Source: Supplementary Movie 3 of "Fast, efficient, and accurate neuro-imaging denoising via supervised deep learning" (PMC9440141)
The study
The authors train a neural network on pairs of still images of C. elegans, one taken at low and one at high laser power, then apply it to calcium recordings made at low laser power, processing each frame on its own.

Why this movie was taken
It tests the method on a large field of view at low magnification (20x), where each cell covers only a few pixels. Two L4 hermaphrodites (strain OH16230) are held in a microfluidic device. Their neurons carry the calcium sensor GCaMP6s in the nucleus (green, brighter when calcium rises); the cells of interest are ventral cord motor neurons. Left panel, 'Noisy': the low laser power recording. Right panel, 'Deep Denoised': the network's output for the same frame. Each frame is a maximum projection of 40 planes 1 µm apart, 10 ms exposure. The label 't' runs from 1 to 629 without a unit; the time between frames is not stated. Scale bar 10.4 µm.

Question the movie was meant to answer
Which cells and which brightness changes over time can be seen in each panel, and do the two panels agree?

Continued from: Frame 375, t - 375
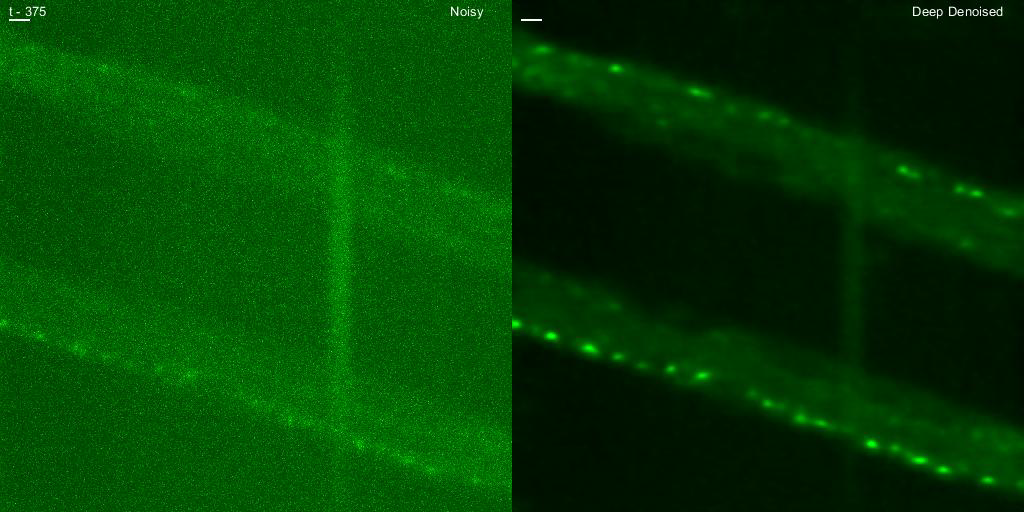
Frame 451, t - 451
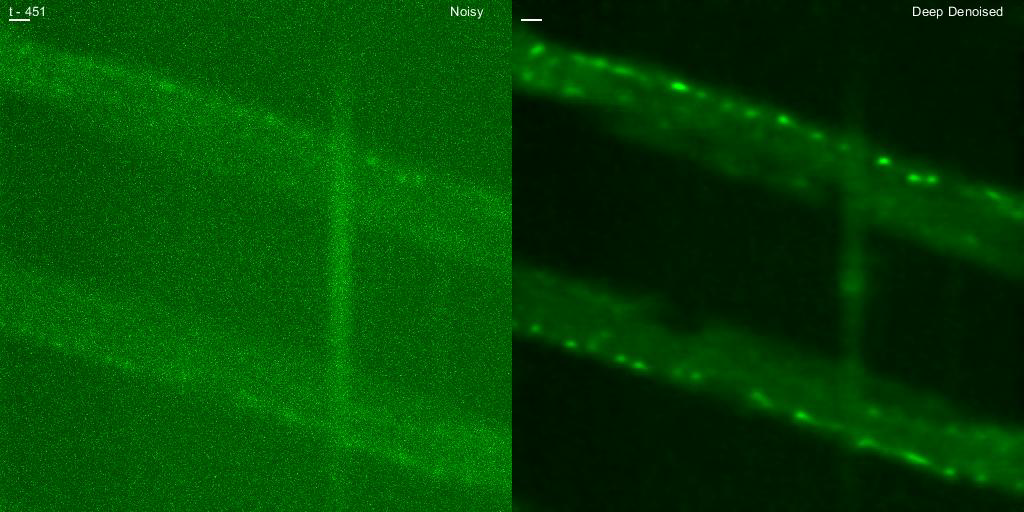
Both cords switch state within a few frames of each other. The upper worm's motor neurons keep the close pair and second nucleus lit through t - 399, with the opposite set dark. At t - 401 the first nucleus past the band and two beyond the second start to gain GCaMP6s signal, and by t - 405 they dominate, while the pair and second nucleus fade over about ten further frames. The overlap is therefore short, as at earlier crossovers, with fast entry and slower decay. The new state holds through t - 451 with clear raw support, slowly weakening, and farther back adjacent nuclei trade prominence too.

The lower worm's motor neurons move first. Their strong set weakens from about t - 391, and between t - 395 and t - 401 the alternate set takes over: neighbours of the midway nucleus, of the group short of the band and of the far-back string. The offsets differ in direction and the body does not shift, so sliding is unlikely. This set is brightest around t - 405 to t - 413 and then declines along the whole cord through t - 451, perhaps as drive weakens or the cells adapt.

The lower cord leads by roughly five frames, which fits separate premotor drive, but this second near-coincidence means a shared cue cannot be excluded.

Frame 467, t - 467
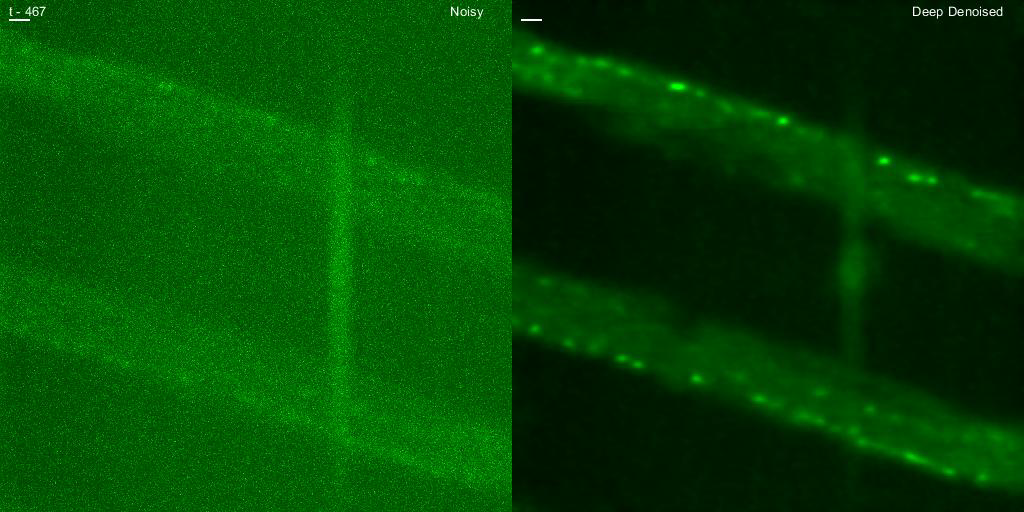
The upper worm's motor neurons stay in the state they had settled into by t - 413. The first nucleus past the band and the two beyond the second keep leading, while two nuclei farther back also stay bright. All decline a little, as they have within earlier visits. Between these two, dimmer nuclei look weaker at t - 467; the raw panel shows a similar dip, but only in that frame and barely beyond noise, so activity narrowing to the most strongly driven cells, as at t - 359, is not established.

The lower worm's motor neurons keep the same set active, with a continuing slow loss of GCaMP6s signal and no switch. The nucleus nearest the band in the group short of it is faint in the raw panel throughout and fainter still at t - 467. A midway nucleus looks prominent again from t - 457 in the denoised panel, while its raw level has hardly changed since t - 451, so its apparent swings are mostly flicker around a low level. Nuclei past the band look more even at t - 467, but the strong set is still dark in the raw panel, so nothing yet shows a crossover.

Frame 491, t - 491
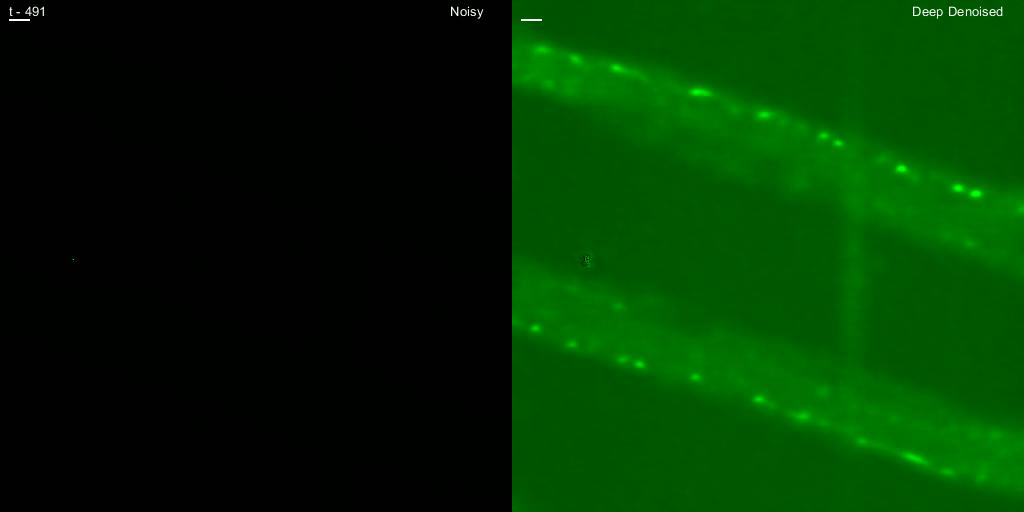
The upper worm's motor neurons switch back to the state last dominant before t - 401, and quickly. Through t - 477 the first nucleus past the band and the two beyond the second still lead. A nucleus at the far end of the cord past the band, which belongs to this set, brightens briefly around t - 473 to t - 477, with raw support. At t - 479 the cord is a nearly even row, again a crossover. By t - 483 the second nucleus, close pair and band-side nuclei have gained GCaMP6s signal as the others fade, and adjacent nuclei farther back trade prominence too. The pair is clear in the raw panel at t - 483 and t - 487. The incoming set rises within about four frames, much as at earlier switches, while the outgoing set fades over several more, so each switch probably reflects an abrupt change in premotor drive followed by slower calcium clearance.

The lower worm's motor neurons keep the same set active with small fluctuations and no switch, so its t - 467 evenness was not a crossover, and a shared cue is less likely. At t - 491 one extreme pixel blanks the raw panel, leaving that frame unverified.

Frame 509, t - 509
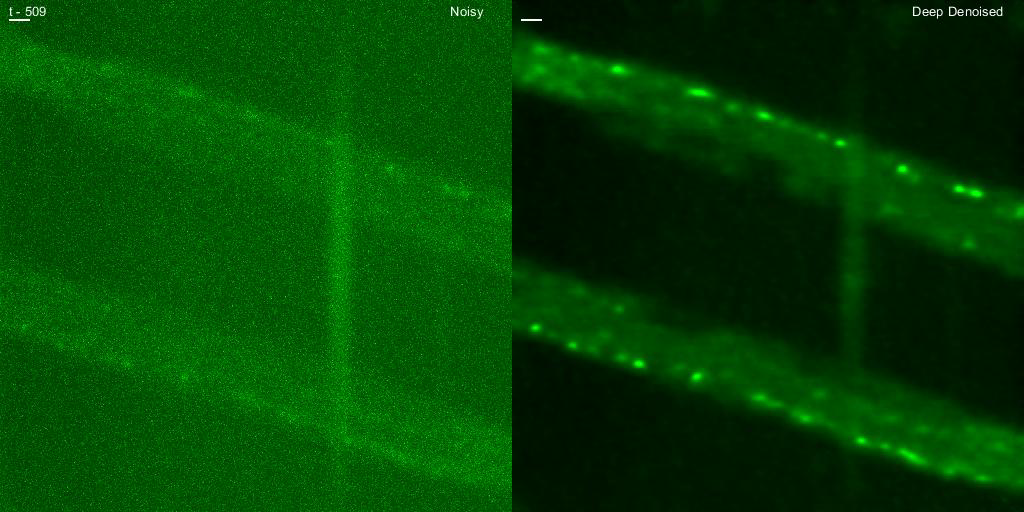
The upper worm's motor neurons stay in the state they entered by t - 483, with no new switch. The second nucleus past the band and the close pair remain the leading cells, matched in the raw panel, so the pattern in the unverifiable t - 491 frame was real. Their GCaMP6s signal nevertheless falls by roughly a third from its level just after the switch, the same slow decline seen within earlier visits. Set members do not stay equally active: the band-side nuclei weaken more by t - 497, and only the one nearer the band looks prominent again by t - 505, in the denoised panel more than in the raw. Calcium there may fluctuate under steady premotor drive, but the network reads the same noisy frame, so the panels' agreement is not independent proof.

The lower worm's motor neurons also keep the same set active. They are slightly weaker around t - 501 to t - 505 and several rise again by t - 509, with raw support when neighbouring frames are pooled; the change is small and could be a weak pulse. The brighter body haze at t - 503 and t - 509 is probably display scaling. The steady upper pattern shows that states can outlast a rapid entry.

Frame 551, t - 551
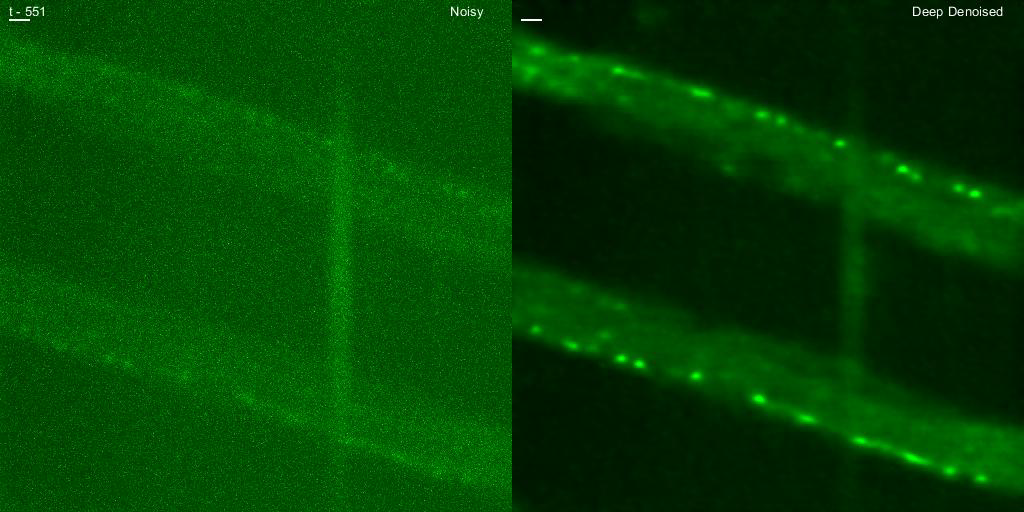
The upper worm's motor neurons stay in the state entered by t - 483, at a low level. The close pair and the second nucleus past the band weaken to a minimum around t - 533 to t - 545, then partly recover by t - 551, with raw support. The first nucleus past the band and its partners stay dark throughout, so this is a waning and partial return within one state, perhaps from fluctuating drive, and not the start of a crossover. The nearly even row seen in the denoised panel comes from the leading cells dimming.

The clearest event is in the lower worm. At t - 541 to t - 543 one far-back motor neuron flashes to more than twice its previous GCaMP6s signal, in both panels, and is back near its old level by t - 545. The end of the cord beside it shifts by several micrometres in those same frames and returns, so the body twitches there. A burst in this neuron could accompany a local muscle contraction, or the bend could excite the neuron; the order cannot be resolved. From t - 545 to t - 551 the far member of the group short of the band, the midway nucleus and others along the cord gain signal together, with raw support, like a weak pulse of the set already active.

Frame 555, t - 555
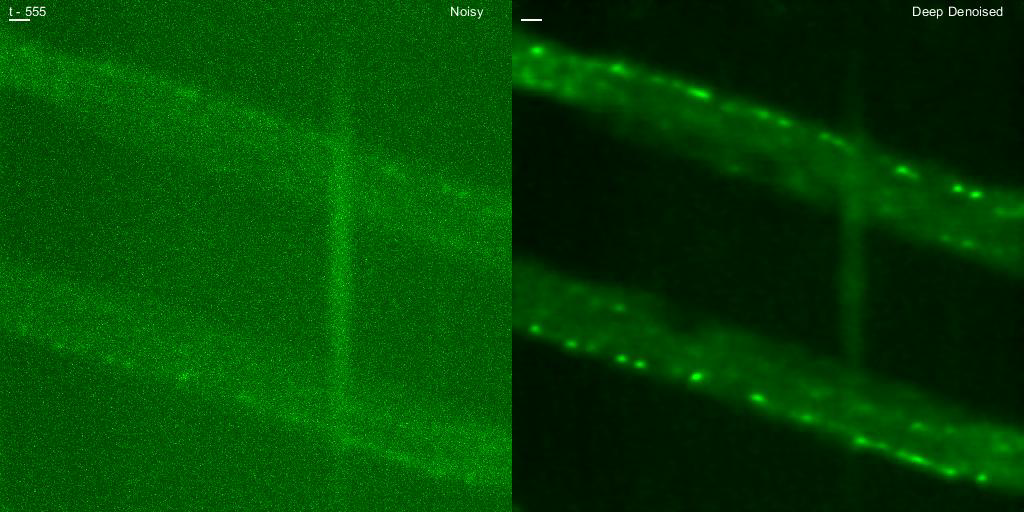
The upper worm's motor neurons stay in the state entered by t - 483. The second nucleus past the band and the close pair keep the lead they had at t - 551, with the pair clear in the raw panel, while the first nucleus past the band stays dark. The second nucleus's neighbour just beyond it and the nucleus beside the band look dimmer by t - 555, but their raw changes are no larger than normal frame-to-frame variation, so network flicker is enough to explain them.

In the lower worm, the midway motor neuron now stands out most, with a distinct raw spot, and its GCaMP6s signal has risen further since t - 551. The far member of the group short of the band nearly keeps its gain, and nuclei past the band dim only slightly. The weak rise along this cord therefore continues, with the midway cell responding most, rather than being handed from one cell to another. The same set stays active, so this is not a switch. Uneven responses would fit shared drive acting on cells of different excitability, but that is a guess. At t - 553 an extreme pixel blanks the raw panel, so that step cannot be verified.

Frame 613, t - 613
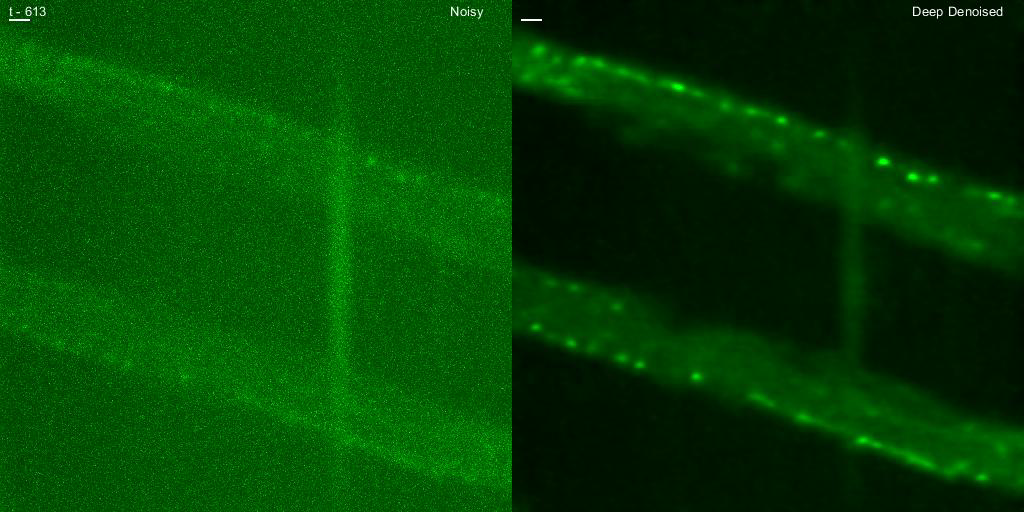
The upper worm's motor neurons switch state again. The close pair still leads at t - 573, with raw support, but the first nucleus past the band has just begun to rise beside the second. By t - 577 the incoming set is strong, and by t - 585 the first nucleus and the two beyond the second dominate as the pair fades. Nuclei beyond the pair light up, and farther back a neighbour takes over from the previously brighter cell. The raw panel shows the main gains, and the state holds through t - 613. The outgoing state lasted from t - 483 to about t - 573, the longest stay so far, so premotor drive probably does not alternate on a fixed rhythm.

The lower worm's motor neurons keep the same set active. The midway nucleus's lead at t - 555 was not sustained. A far-back nucleus flashes alone at t - 575 to t - 577, in both panels, as it did more strongly at t - 541. Then nuclei along the cord dip together around t - 579 to t - 587 and recover by t - 597. The dip is present in the raw signal measured against the band, so it is a real fall in calcium and not just display scaling. With one cord switching while the other only dips, separate control in each animal remains likely.

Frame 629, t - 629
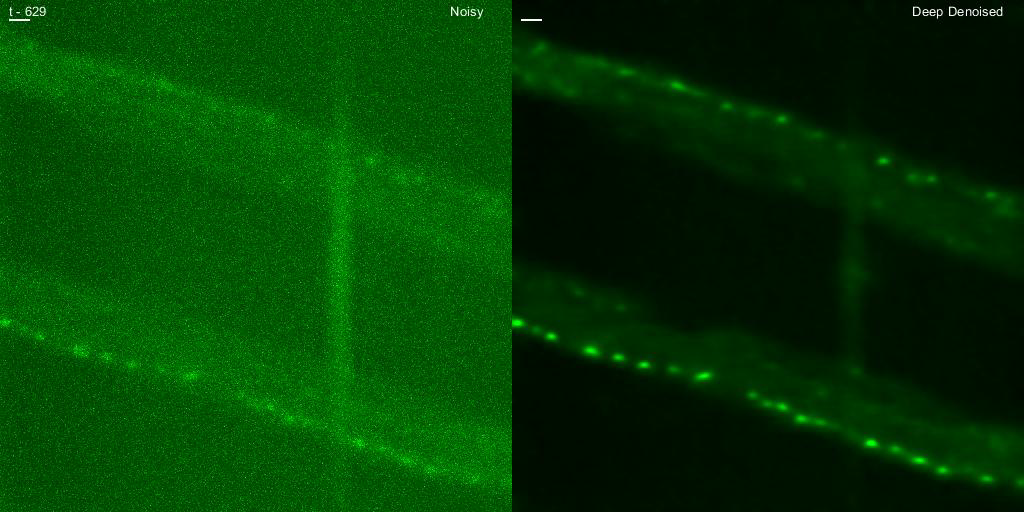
The lower worm's motor neurons undergo an abrupt, cord-wide calcium rise, one of the clearest in the recording. At t - 617 the cord is subdued and its midway nucleus has lost prominence. By t - 621 nuclei light up from the far-back string to well past the band, and they stay bright through t - 629. The raw panel shows them as a distinct row of spots, so the rise does not depend on the network. The active cells also change: far back, bright nuclei now lie between positions that led at t - 613, and their offsets are too uneven for body sliding. This fits a switch to another set with strong recruitment, probably by premotor drive, and recalls t - 179 to t - 183.

The upper worm keeps its pattern, with the first nucleus past the band still visible in the raw panel; its apparent dimming is largely display scaling. One cord switching alone again favours internal control. Such strong signal this late shows that the lower worm's GCaMP6s was not exhausted by bleaching.

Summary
Motor neurons of the ventral nerve cord drive or relax body-wall muscle, and premotor interneurons set which group is active. Nuclear GCaMP6s reports their calcium, smoothed in time. Each cord here alternates between two recurring activity patterns while its nuclei barely move.

In the upper worm, one pattern features the close pair and the second nucleus past the band (t - 1, fading by t - 39; about t - 47 to t - 61, t - 143 to t - 161, t - 249 to t - 275, t - 341 to t - 401, t - 481 to t - 573). The other features the first nucleus past the band and two beyond the second (about t - 65 to t - 139, t - 165 to t - 245, t - 281 to t - 335, t - 405 to t - 477, t - 577 to t - 629).

The lower worm begins with a weak set, which pulses together several times (around t - 25, t - 53 to t - 69, t - 97 and t - 135) and falls silent by t - 165. A stronger set takes over at t - 179. The weak set returns at about t - 225 to t - 245, t - 299 to t - 317 and t - 399 to t - 613, with the strong set between and again from t - 619. Changing premotor drive probably causes these switches, but direction is unknown.

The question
The movie answers it largely. Both panels show the brightest motor neurons at matching positions (t - 1, t - 343, t - 629), and every main switch has a raw counterpart. Traced over time, raw and denoised signals rise and fall together in nearly all cord nuclei, including dim ones that no single raw frame reveals. Single-frame flicker, such as t - 39 to t - 43 or t - 375, is not reliable. Some neighbours still merge. Specks in the bodies are also present in averaged raw frames, so they are real structures of unknown identity and not network inventions.

Absolute brightness cannot be compared by eye, because frames are apparently scaled separately; extreme pixels blank the raw panel at times, as at t - 491. Agreement is also not independent proof, since the network reads the same frame. High-power ground truth is missing here; the paper's whole-brain movie has it and the panels agree well, but its low-power input is much cleaner.

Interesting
1. Each cord returns to two sets of active cells, often with neighbours trading prominence. These could be backward and forward A- and B-type states in worms that cannot crawl, stabilised by reciprocal inhibition between the two premotor circuits (PMC5780044). I am very confident of the recurrence, only moderately of this meaning. Cell identification with multicolour labelling, plus silencing of AVA or AVB, would test it.

2. At each upper-cord switch the incoming set rises within a few frames while the outgoing set fades more slowly, so both are lit briefly (t - 61 to t - 65, t - 249, t - 479, t - 401 to t - 407). Slow nuclear calcium clearance is the simplest cause, with true co-activation possible. A faster cytosolic calcium or voltage sensor could separate these.

3. The lower worm's early pulses and later single-cell flashes (t - 541, with a local body twitch) show activity within a state. A-type neurons can oscillate without premotor input (PMC5780044), so this may arise in the cord itself. I am confident of the events and unsure of the cause. Recording after premotor ablation would test it.

4. The two worms mostly switch separately (t - 179, t - 621), with irregular dwell times, suggesting internally generated switching. Two near-coincidences (around t - 249 and t - 400) are no more than chance would give, but leave a shared cue possible. Longer recordings of many pairs, with and without light or mechanical pulses, would test this.

